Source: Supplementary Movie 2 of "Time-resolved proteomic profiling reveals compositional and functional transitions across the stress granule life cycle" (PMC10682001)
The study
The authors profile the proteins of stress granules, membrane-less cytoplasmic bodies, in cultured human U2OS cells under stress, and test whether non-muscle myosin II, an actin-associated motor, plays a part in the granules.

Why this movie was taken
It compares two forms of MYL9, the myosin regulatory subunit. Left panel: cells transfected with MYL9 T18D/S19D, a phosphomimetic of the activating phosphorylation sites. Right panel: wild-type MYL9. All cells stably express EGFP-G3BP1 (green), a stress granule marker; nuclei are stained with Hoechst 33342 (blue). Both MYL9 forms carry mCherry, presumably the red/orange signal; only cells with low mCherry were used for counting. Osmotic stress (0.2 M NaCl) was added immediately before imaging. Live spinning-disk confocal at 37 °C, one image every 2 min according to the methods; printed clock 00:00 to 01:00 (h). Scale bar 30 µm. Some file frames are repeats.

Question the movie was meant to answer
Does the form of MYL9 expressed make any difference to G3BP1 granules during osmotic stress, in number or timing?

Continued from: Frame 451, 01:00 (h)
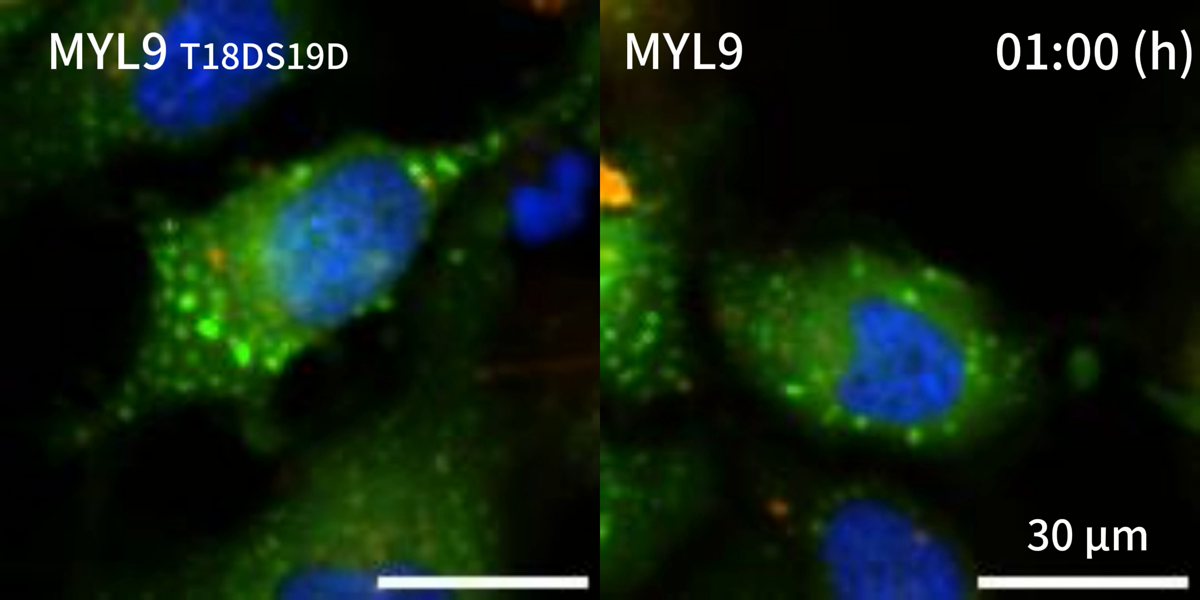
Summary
Hypertonic salt drives soluble G3BP1 into stress granules. From other work, water loss crowds the cytoplasm and exposed mRNA can bridge G3BP1, but U2OS cells under sorbitol make granules even without G3BP1/2 (PMC8712688), so G3BP1 may be a marker here rather than the driver. None of this is measured.

At 00:00 EGFP-G3BP1 is dispersed in both featured cells, and through 00:08 they remain in a lag; only the wild-type cell shows slight shrinkage then. The T18D/S19D cell forms fine puncta at 00:12, many by 00:14, at scattered sites, as expected for local nucleation. Its granules brighten by 00:20 while the surrounding cytoplasm dims, then change little after about 00:36. Two probable fusions are seen, at 00:26 and by 00:42, so growth combines recruitment with coalescence. The wild-type MYL9 cell shows faint puncta at about 00:18 and clear ones by 00:24–00:28; these brighten to about 00:36 without a clear change in number, then level off dimmer. Both cells keep granules to 01:00 under continuing salt. In the phosphomimetic cell, dispersed EGFP rises after 00:22 as the body contracts, so the plateau is not explained by an emptied soluble pool.

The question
Partly. In the featured pair, the phosphomimetic cell forms granules about six minutes earlier (00:12 against 00:18) and ends with brighter granules, a few enlarged by merging. It has more strong granules, but its total count of detectable puncta is similar. The frame at 00:14 shows the lead best; 00:36, 00:52 and 01:00 show that wild type does not close the gap. This is compatible with active myosin II promoting assembly.

It does not establish that effect. The lower cell in the phosphomimetic field gains fine puncta from about 00:14 but stays mostly diffuse, although its mCherry suggests it expresses the mutant; a neighbour in the wild-type field has puncta by 00:12. In the companion movie, vehicle-treated cells also show fine puncta by about 00:10–00:12, so this wild-type cell may be slow rather than the phosphomimetic cell fast, though that is a separate experiment. G3BP1 level, shrinkage and focus are uncontrolled, and the focal plane seems to differ between the cells. Aspartate or glutamate may also imitate phosphorylation poorly: fly light-chain phosphomimetics have reduced motor activity (PMC5201417). Counts across many matched low-mCherry cells are needed. Disassembly is not tested.

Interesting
First, neighbouring cells under the same salt differ greatly in condensation. In the phosphomimetic field they differ more clearly in extent than in onset. Their G3BP1 concentration or water loss may set individual thresholds. The variation is clear; its cause is a guess. Measuring each cell's volume, EGFP-G3BP1 and mCherry before stress, then regressing onset time and final extent on them, would test this.

Second, granules in the phosphomimetic cell favour the outer cytoplasm and arm, leaving a smoother zone beside and partly over the nucleus; wild type shows a similar zone beside its nuclear notch. Packed organelles may exclude granules, or actomyosin may retain them peripherally. I am moderately sure of the pattern, though thickness could blur it. Z-stacks with Golgi, ER and actin markers, with and without blebbistatin, would distinguish these.

Third, a small G3BP1-containing body appears in the thread beyond the wild-type cell's tip by 00:44, then rounds up and brightens in place while the thread fades, and remains to 01:00. It is probably a bead or fragment on a thinning process, not drifting debris; confidence is moderate. A membrane dye and faster volumetric imaging would show its origin.

